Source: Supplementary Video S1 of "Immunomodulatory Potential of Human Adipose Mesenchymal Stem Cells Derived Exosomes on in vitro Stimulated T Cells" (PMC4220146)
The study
The authors collect exosomes (small membranous vesicles) released by cultured human adipose mesenchymal stem cells from healthy donors, add them to stimulated human blood lymphocytes, and test what they do to T cell proliferation, differentiation and IFN-γ production.

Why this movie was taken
It is part of the characterisation of the vesicle preparation before the T cell experiments. Vesicles were pelleted from cell supernatant by ultracentrifugation, resuspended in PBS, diluted 1:10 in sterile-filtered PBS and recorded on a NanoSight nanoparticle tracking instrument, which relates the rate of Brownian motion of each particle to its size. No cells are filmed; this is a suspension of particles. The view is a single greyscale panel, with particles appearing as bright spots on a dark background; no fluorescent label is mentioned. The file has 300 frames of 640 by 480 pixels. Frame interval and scale are not given, and no clock or scale bar is visible in the frames supplied.

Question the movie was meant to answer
What particles are present in the exosome preparation, how many are there, and how do they move, as a basis for estimating their size and concentration?

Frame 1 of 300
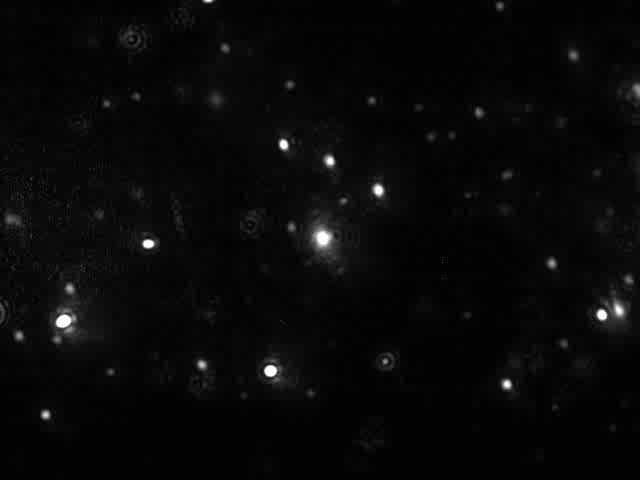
The particles are vesicles and other nanoparticles shed by human adipose mesenchymal stem cells, now suspended in PBS without their parent cells. In other work, exosomes form when the membrane of a late endosome buds inward, and leave when that multivesicular body fuses with the plasma membrane; each is a lipid bilayer, typically 30 to 150 nm across, enclosing cytosolic protein and RNA. Such vesicles can carry signals to lymphocytes, which is why the authors will add them to stimulated T cells. Here the probe is physical: water molecules buffet each vesicle, and small ones diffuse faster, so their paths give hydrodynamic size and their number gives concentration.

At the start, the suspension is dilute and mostly dispersed, with a few dozen separate scatterers and no large mat of aggregate. It is also heterogeneous: roughly ten scatter intensely while many are faint. Scattering rises very steeply with size, and in such instruments vesicles below about 50 nm escape detection (PMC3280380), so the smallest exosomes may be missing. The brightest could be larger vesicles or small clusters, though refractive index and depth also matter. Ringed spots may be particles out of focus or marks in the optical path. Two particles lie close together near one edge, which may be chance overlap. Without a label, co-isolated proteins or lipoproteins (PMC5699187) cannot be excluded, and one frame says nothing yet about motion.

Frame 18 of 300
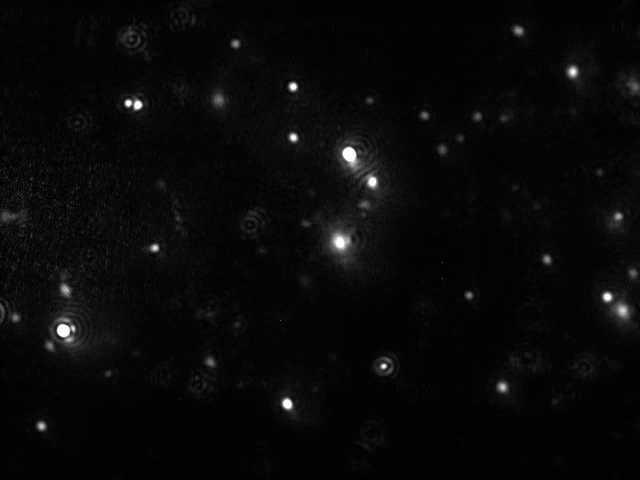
The vesicles are diffusing independently: water molecules strike each one unevenly, so it takes a random walk with no motor or cell driving it. Neighbours step in different directions, and any shared flow is slight: of about 50 mobile particles followed through most of the interval, 24 end further right and 14 further left. One bright particle near the bottom travels far while another at lower left barely shifts; over so few steps this may be chance rather than size.

Brightness is a poor guide to size. One vesicle left of centre dims, brightens sharply and dims again, and another above centre becomes intense, probably by moving through the laser sheet and focal plane. The strongest scatterer, near the middle, behaves differently: it falls to about a quarter of its intensity and recovers within two frames, with little displacement, which is abrupt for diffusion in depth and could be a change of orientation or interference.

The close pair at the edge changes spacing and orientation, favouring chance overlap over a rigid cluster. Two others at upper left drift almost together but remain resolved, with no sign of fusion. Several ringed spots stay fixed, so they are probably adhered material or optical contaminants, not freely suspended vesicles.

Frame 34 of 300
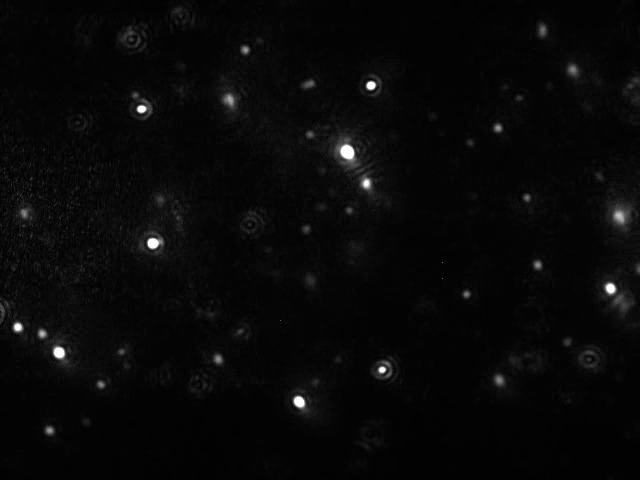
Thermal motion keeps redistributing the vesicles sideways and in depth, so the set of particles detectable in the illuminated, focused layer is turning over. A particle above centre goes from faint to intense as it drifts, most likely entering that layer. The strong scatterer near the middle flickers and fades, but it does not leave: it persists as a dim diffuse patch in nearly the same place, so loss of sideways position or bursting is excluded, and a change of orientation, focus or interference remains.

The upper-left pair merges into one spot, then reappears as a bright and a faint particle. That argues for crossing at different depths or a brief contact, against membrane fusion or lasting aggregation.

Some dim particles at upper right travel far while the central bright one ends almost where it began, yet the bright lower-left particle shifts clearly. Single net displacements therefore do not show that dim particles are smaller. A weak common flow is now detectable: 30 of the mobile particles followed end further right and 15 further left.

A ringed spot at lower right moves and brightens, so some ringed spots are suspended particles, alongside the fixed ones.

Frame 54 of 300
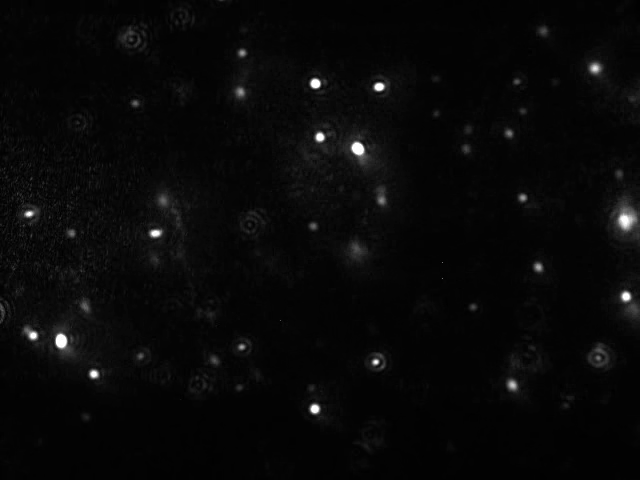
The vesicles are still being moved by thermal collisions, with a weak rightward drift added: of about 45 followed through most of the interval, 26 end further right and 10 further left, bright and faint alike. The fixed rings stay put, so a camera shift is unlikely. Flow or slight convection in the chamber would fit. Per frame the drift is only about a tenth of a typical random step, so it is easily hidden over short paths, but it must be subtracted before sizing (PMC8478152), or vesicles will appear to diffuse too fast and be sized too small.

The central bright particle that ended where it began over the previous interval now shifts as far as several dimmer ones, so brightness does not predict its mobility.

Several particles dim and recover within a few frames, including the central one, while two above and left of it become intense. Movement in depth remains likely, though tumbling of non-spherical particles or interference could contribute. At lower left, two particles converge, look like one, then separate again into bright and faint spots, arguing against stable aggregation.

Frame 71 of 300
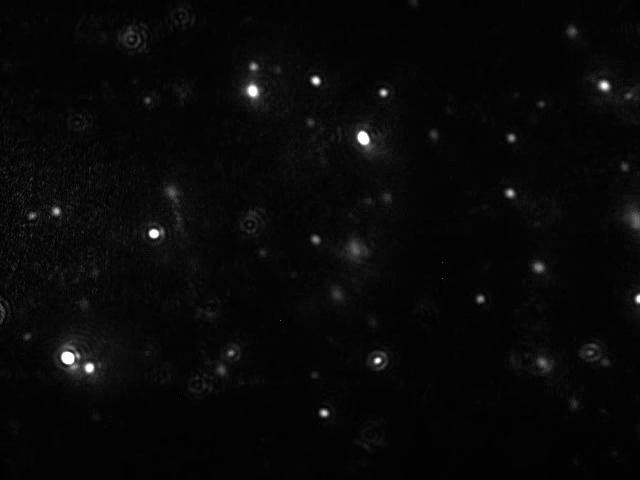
Brownian motion dominates each step, but the common drift persists: 30 of about 50 vesicles followed end further right, one leaving past the right edge, against 12 that end further left, including two ringed ones. The drift is no weaker than before; it is simply small beside each random step, so several vesicles barely shift. The widest wanderers are a lower-right particle and a faint upper-right one, while a similar neighbour finishes almost where it began; single net displacements scatter this much by chance, so size must come from mean squared displacement.

Wandering in depth probably explains part of the brightness change. One central vesicle fades steadily while its neighbour brightens, and the upper-left one flares within about three frames, which could also be tumbling or interference. A left-edge particle disappears and reappears, so a count at one instant undersamples the suspension.

A close pair right of centre separates, arguing against a rigid cluster. Near the left edge, two dim vesicles meet, part at about frame 58, meet again and part by frame 64, each time along a different line. At lower left, two bright particles approach but stay resolved, with no evidence of binding.

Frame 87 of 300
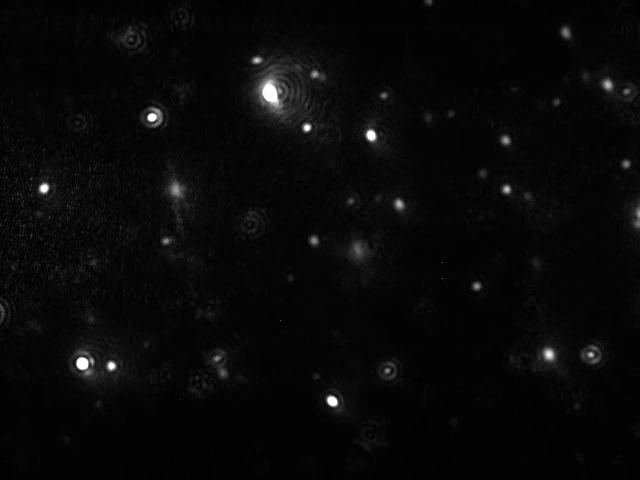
The vesicles keep walking independently while the slow rightward drift continues beneath their random steps: 26 of those followed end further right and 13 further left. The bright particles at lower left and near the bottom go right; several on the right side and one near the left edge go the other way, as expected when diffusion exceeds flow over so short a path. The lower-left pair shifts together yet first closes slightly, then widens and rotates, so the two are not rigidly joined.

One bright vesicle left of centre intensifies, then almost vanishes within about three frames, leaving a faint spot nearby. If that spot is the same particle, it probably left the illuminated, focused layer or turned to a weakly scattering orientation rather than burst. Two others above it brighten, one gradually with rings, the other abruptly.

The diffuse spot near the middle is the once-intense scatterer seen there since the start. It keeps changing brightness severalfold with little sideways movement, so it is a suspended particle and belongs in the count, although brightness-based thresholds would lose it repeatedly. The thin streak left of centre is fixed and should be excluded, but the diffuse spot at its upper end also varies and may be a separate particle.

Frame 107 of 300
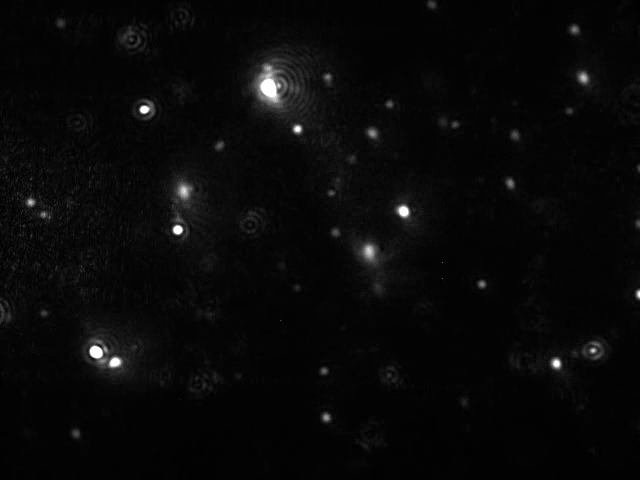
Brownian motion continues to turn over the vesicles in the detectable layer, and this interval answers an earlier question. The vesicle left of centre that had nearly vanished brightens, stays dim for over ten frames, then becomes intense close to where it faded. If it is the same particle, it did not burst; movement in depth or a change in orientation is likelier. Another vesicle right of centre is almost lost for several frames, then returns brighter than before, while the bright one above it dims. Brief gaps like these can break tracks or count one vesicle twice.

The lower-left pair separates, then closes and rotates but remains resolved, still without evidence of binding. A faint neighbour appears beside the left-edge particle; it probably drifted into view, though splitting cannot be excluded. The rightward drift is at its weakest so far but not absent: 25 vesicles followed end further right and 11 further left.

The diffuse scatterer near the middle brightens severalfold after about frame 95 and shifts visibly while the fixed rings do not, as does the diffuse spot left of centre, confirming that both are suspended.

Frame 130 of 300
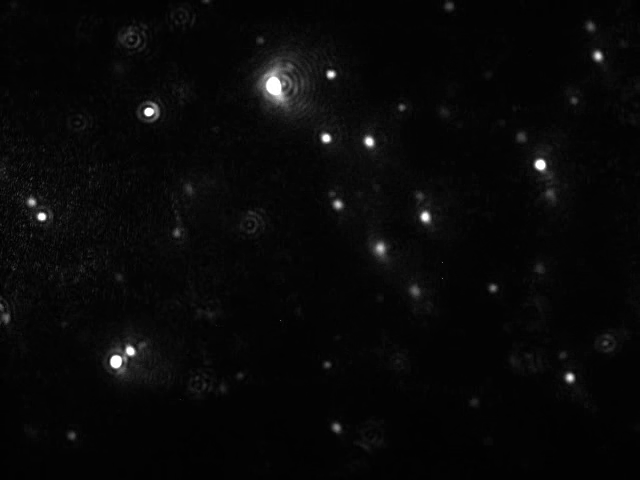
The rightward drift is stronger in this interval, though still small beside each Brownian step: of about 45 vesicles followed, bright and faint, 33 end further right and only 7 further left, and one leaves past the right edge, while the fixed rings stay put. The rate may vary slowly, so sizing should subtract it interval by interval.

The lower-left pair closes, looks like one spot, then reopens with the fainter vesicle on the other side of the line it started from, while a third faint particle stays distinct. That argues against fusion or lasting aggregation; they probably crossed at different depths or touched briefly.

The diffuse scatterer near the middle becomes compact and intense: after dimming at frame 109 it rises several-fold in a single frame, stays near saturation for over ten frames, then dims late. A jump that sudden, with little sideways movement, fits a change of orientation or interference better than a gradual passage through focus. Left of centre, one vesicle dims abruptly, recovers for several frames and fades again, while its diffuse neighbour fades gradually; the first could be tumbling, the second is most likely leaving the detectable layer.

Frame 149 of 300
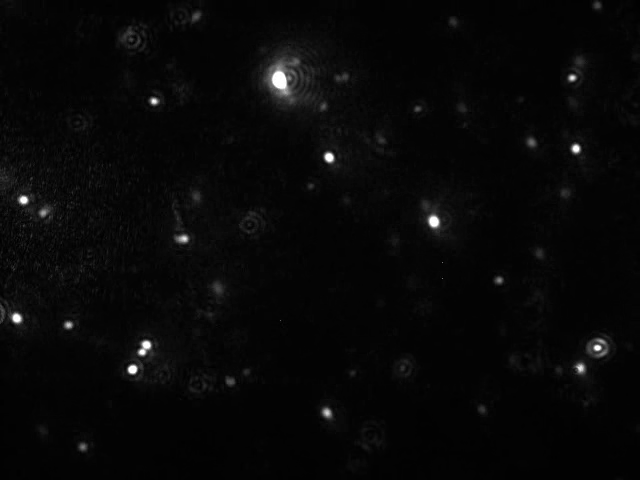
The vesicles again combine independent Brownian steps with a weak rightward drift. Of about 50 followed, bright and faint, 38 end further right and 9 further left, while their vertical steps go both ways and the fixed rings stay put; the bottom-centre particle and the ringed one at lower right step left. The bias has now persisted through every interval, which makes slow flow in the chamber the simplest cause.

Depth turnover is pronounced. Near the middle, several vesicles fade over 10 to 15 frames, including the strong scatterer, whereas one right of centre stays detectable and intensifies. Two others appear near the left edge, and the lower-right ringed particle gains a bright core. Gradual fading suggests vesicles leaving the detectable layer; abrupt flicker could also be tumbling or interference.

At lower left, two vesicles converge, look like one by frame 139, then reappear as two with their axis rotated. They did not visibly fuse, but they remain very close, so brief association is possible. Left of centre, a brightened spot becomes elongated, and beside the upper bright particle a dim spot ends with two lobes; each may be two overlapping particles or one irregular one.

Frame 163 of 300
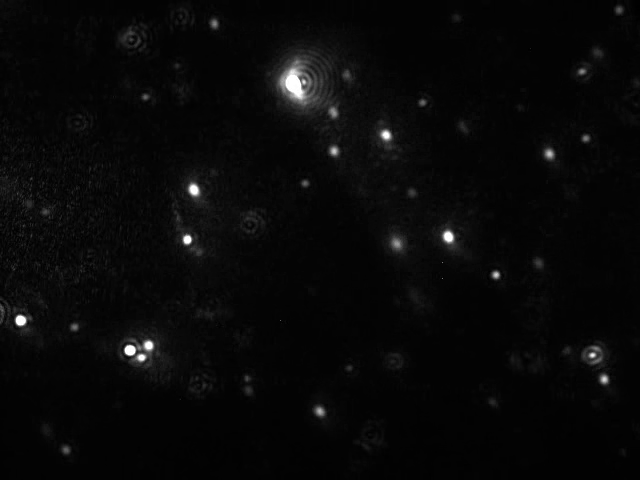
Three vesicles at lower left diffuse into a tight trio, but this looks like chance crowding rather than clumping. The brightest moves toward the other two and nearly overlaps one around frame 156, yet all three are resolved at the end. The earlier close pair has also opened up, which weakens the brief association I suggested. At lower right, another vesicle nearly touches the ringed one, then moves clear.

The elongated spot left of centre flares within two frames, becomes lobed, then ends compact with a faint neighbour. That fits two overlapping particles separating, though a tumbling irregular particle remains possible. The vesicle above it brightens more gradually, while two near the left edge fade, one recovering briefly; movement in depth probably explains much of this turnover. The strong scatterer near the middle, very dim for over twenty frames, begins to return.

The rightward drift continues, with 31 of the vesicles followed ending further right and 12 further left. It is uneven: stronger in the upper half, weaker in the lower half, where the bottom-centre and ringed particles move left, so a single drift correction could bias sizing.

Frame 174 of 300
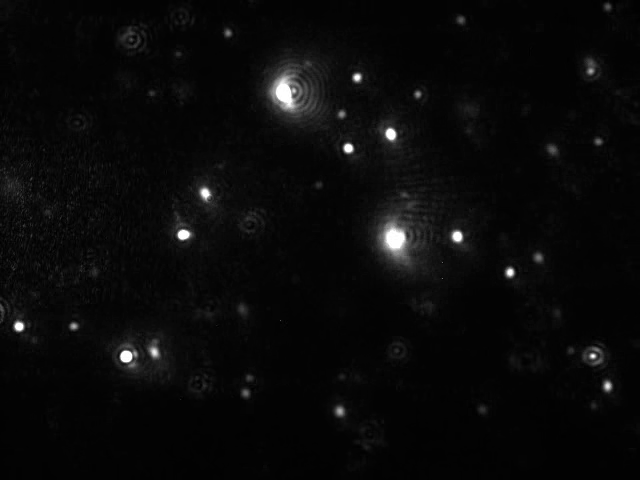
One strong scatterer right of centre now dominates its surroundings, and it is the same one that has flared and faded near the middle since the start. It is diffuse at first, sharpens, dims again at frames 168 and 173, then becomes intense with a halo while barely moving sideways. Swings of severalfold within one or two frames are hard to explain by diffusion in depth: in a comparable instrument even 40 nm particles should need about 12 s to diffuse out of a 30 µm light sheet (PMC8478152). An irregular particle tumbling, or interference, is likelier, and not growth or fusion. Its glare could hide smaller, exosome-sized vesicles nearby and lower their count. The vesicle above it fades and recovers twice, while another beside the upper bright particle sharpens abruptly.

The lower-left trio does not hold together. The middle particle is lost within four frames, either fading or overlapping a neighbour, and the other two separate. The outer one ends elongated, so two particles may overlap there. This supports chance crowding.

Many vesicles again end further right, though the upper bright particle and some faint ones move left. The bottom-centre particle reverses to travel right, so its earlier leftward step was chance rather than a local current.

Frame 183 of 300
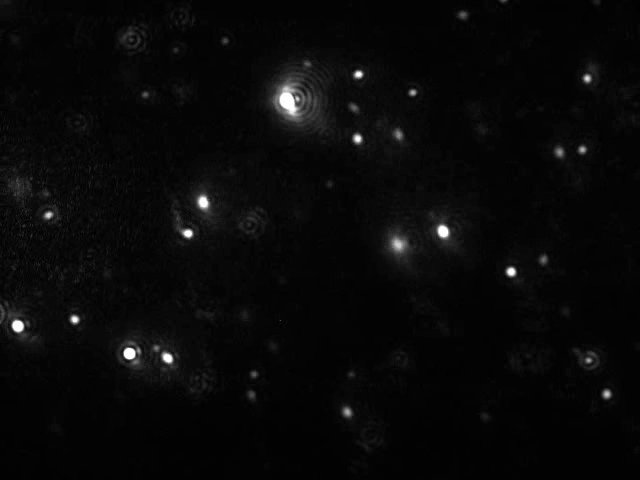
The strong scatterer right of centre flickers on a scale of single frames. It dims sharply within one frame, partly recovers, flares at frame 180 and collapses again by the next, while barely shifting sideways. Rotation of an irregular particle, or interference, therefore remains likelier than passage through the layer. The vesicle above it fades almost completely over about four frames, returns and dims again; movement in depth remains possible there.

Beside the upper bright particle, the spot that sharpened earlier changes shape: it is drawn out along a diagonal at frame 180 and compact again by 183, as a tumbling two-lobed particle or an overlapping pair would be.

At lower left, the elongated outer spot opens into a bright and a faint particle, supporting overlap and suggesting the middle one was hidden rather than lost. Near the left edge, a faint particle brightens progressively and gains a ring, probably drifting into the detectable layer.

Rightward steps outnumber leftward ones about three to one, but upper vesicles go both ways, and the scatterer's bright neighbour moves left toward it. Brownian motion remains evident over an uneven flow.

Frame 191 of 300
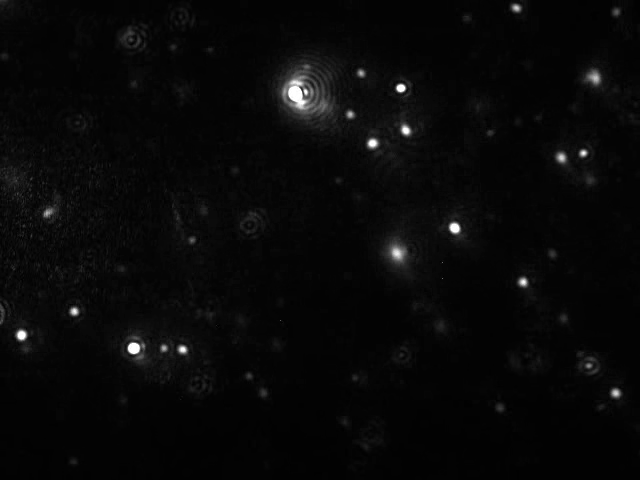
Vesicles keep leaving and entering the detectable layer, most clearly left of centre. The upper of two neighbours there collapses to a diffuse smudge by frame 186, while the lower stays bright until then and fades over the next two frames. That staggered loss fits separate movements in depth better than a shared illumination change, although tumbling remains possible. The thin streak beside them persists in place, so it is fixed background and not a suspended vesicle. The bottom-centre vesicle also fades, while one near the upper bright particle sharpens and brightens.

At lower left, the outer bright vesicle moves away from its faint neighbour, leaving all three well separated and ruling out a rigid trio. The strong scatterer dims around frame 186 and partly recovers, with its bright neighbour moving away. Most bright particles end further right, but one upper vesicle moves left, so the weak drift still adds to independent Brownian steps.

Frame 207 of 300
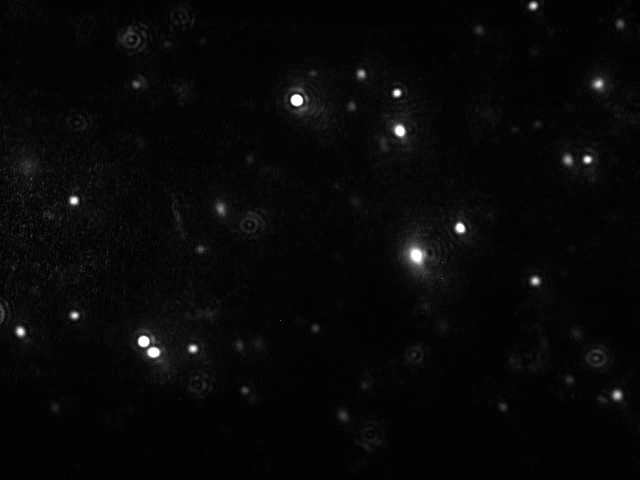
Two vesicles at lower left now stay close for longer than the earlier crossings. The faint middle one moves toward the brightest, intensifies, and by frame 199 sits beside it, where it remains to the end, still resolved, with little change in their axis. Brief contact or loose association is plausible; overlap in depth could look the same, and nothing shows fusion. At far right, another pair nearly touches around frame 202, then separates, as chance crossing predicts.

The strong scatterer dims for about eight frames, then flares while moving clearly rightward, farther than its bright neighbour. Unlike the previous intervals, it does not stay put here, so it is freely suspended and diffuses like its neighbours even though it flickers. Above it, one vesicle flickers repeatedly while its neighbour fades overall to a smudge, so no shared illumination change explains both.

Near the left edge, an elongated spot gives way to two particles, probably overlapping vesicles separating, though one may have drifted in. Many vesicles again end further right, some left, in keeping with the weak flow.

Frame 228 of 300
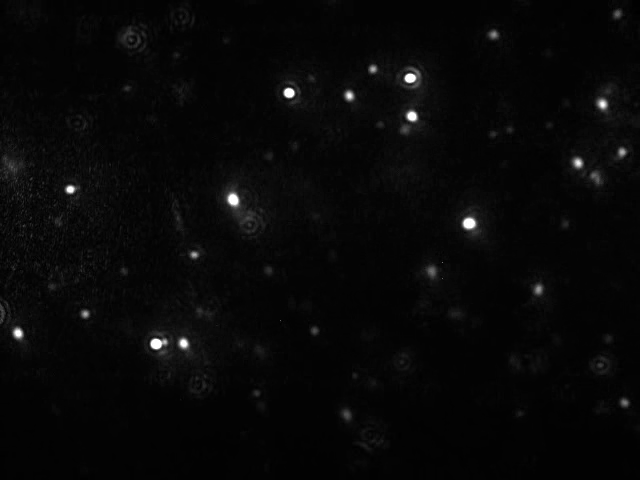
The two vesicles at lower left remain neighbours but are not rigidly joined. Between frames 207 and 221 the dimmer one swings beneath the brightest, at close range; by 225 it has faded and moved into the gap between the brightest and the third vesicle, and it ends close again. Weak association remains possible, but the changing spacing and the companion's separate fading favour independent diffusion at different depths. At far right, the earlier close pair separates widely while a faint third particle appears below, probably drifting in.

The strong scatterer stays bright until about frame 219, then flickers downward rather than fading smoothly: it drops by more than half at 220, is back to full intensity at 221, drops again at 222 and reaches a smudge by 226, partly recovering by the end. It moves right and downward meanwhile, and its bright neighbour stays intense. Reversals within single frames again favour tumbling or interference over departure from the detectable layer. Left of centre, a vesicle brightens progressively, probably entering that layer. Most bright particles end further right, but several move left, so weak flow still adds to Brownian motion.

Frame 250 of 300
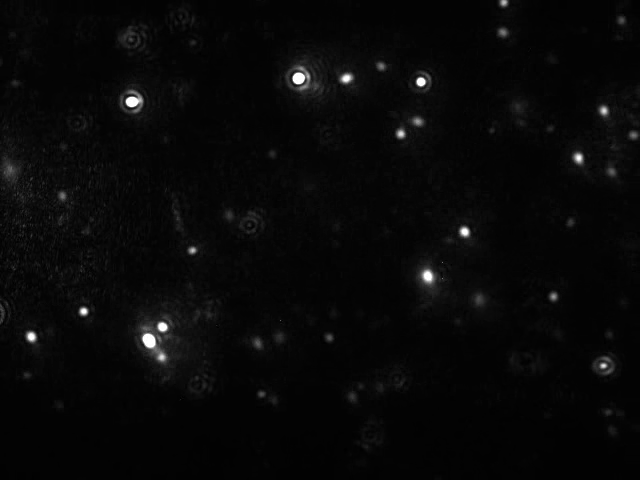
Diffusion keeps exchanging the vesicles in the detectable layer, but one upper-left arrival is more abrupt than diffusion in depth would predict: a faint spot, almost lost by frame 238, becomes bright in a single frame at 239, dips at 241, then climbs to saturation by about 246, ringed and little displaced sideways. A turn into a strongly scattering orientation, or interference, fits that onset better than growth, with depth perhaps shaping the later rise. The vesicle left of centre does the reverse, staying bright to frame 243 and then fading sharply to a faint smudge; the bottom-centre particle also fades late.

The strong scatterer brightens, dims, flares around frame 243, dims again and ends bright, with little sideways movement, so tumbling or interference remains likeliest. Above centre, one small spot shows two lobes along a diagonal at frame 232 and along a horizontal line at 242, as a tumbling doublet would.

At lower left, the two companions nearly overlap around frames 232 to 235, then separate and spread around the brightest. The resulting tight trio remains resolved; loose association is possible, but the changing arrangement excludes a rigid cluster. Horizontal steps remain mixed, with rightward movement commoner, so any flow is uneven.

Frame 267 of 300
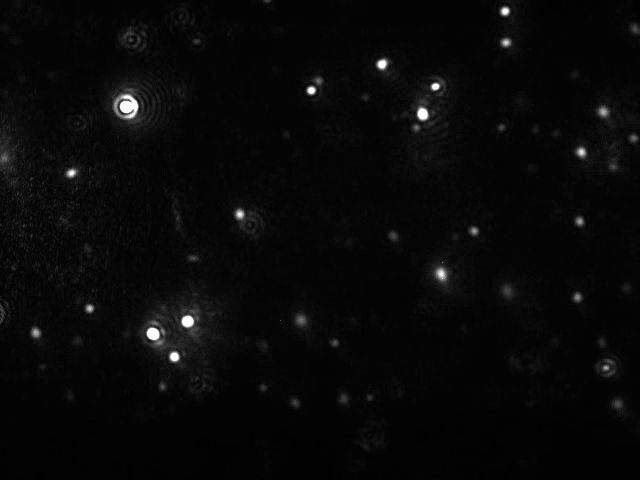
The lower-left vesicles spread apart, which weakens the loose association I left open at frame 250. The upper companion moves steadily away from the brightest after about frame 253, the lower one also shifts outward, and all three end well separated. Chance crowding now explains the trio better than binding.

Near the upper bright particle, a faint companion becomes visible by about frame 256 and gradually separates. Glare probably hid it or it drifted in, though splitting cannot be excluded. Just right of there, one of two neighbours becomes intense within three frames and stays so while the other eventually dims, consistent with separate movements in depth.

The strong scatterer collapses to a smudge around frame 264 and partly recovers, again favouring tumbling or interference. The upper-left arrival dips, then flares with little displacement, so depth entry alone may not explain it.

Most vesicles I can follow end further right, bright and faint alike, while the upper-left one moves left; weak flow still probably adds to Brownian motion.

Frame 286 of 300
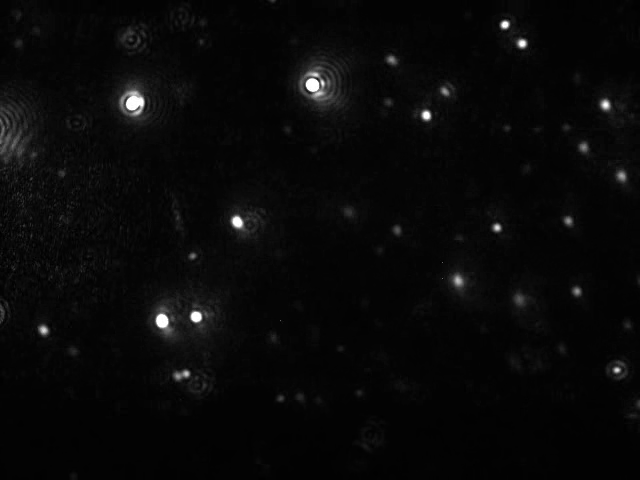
Vesicles above centre illustrate why brightness cannot stand in for size. A bright particle and its faint neighbour stay distinct to about frame 277, then a single intense, haloed spot replaces them by 280 and persists. Passage into a better-lit depth, with overlap or glare hiding the companion, is likeliest; contact or coalescence cannot be excluded unless the companion reappears.

Just right of there, a small spot again shows two lobes, around frames 269 and 283, with its axis turned, and is compact between. Its lobes have stayed together since at least frame 149, whereas two unattached vesicles diffusing at the usual rate would be expected to part within a few tens of frames. It is therefore probably one tumbling doublet or irregular aggregate, the clearest candidate here for lasting association, although optical distortion could contribute to its shape.

At lower left, the lower vesicle of the trio fades and moves away, ending beside a different, fainter one. This exchange of neighbours supports chance encounters over binding there. The strong scatterer dims, flares around frame 280 and dims again while moving rightward, so its flicker cause is not settled. Rightward steps remain common but not universal, consistent with uneven flow.

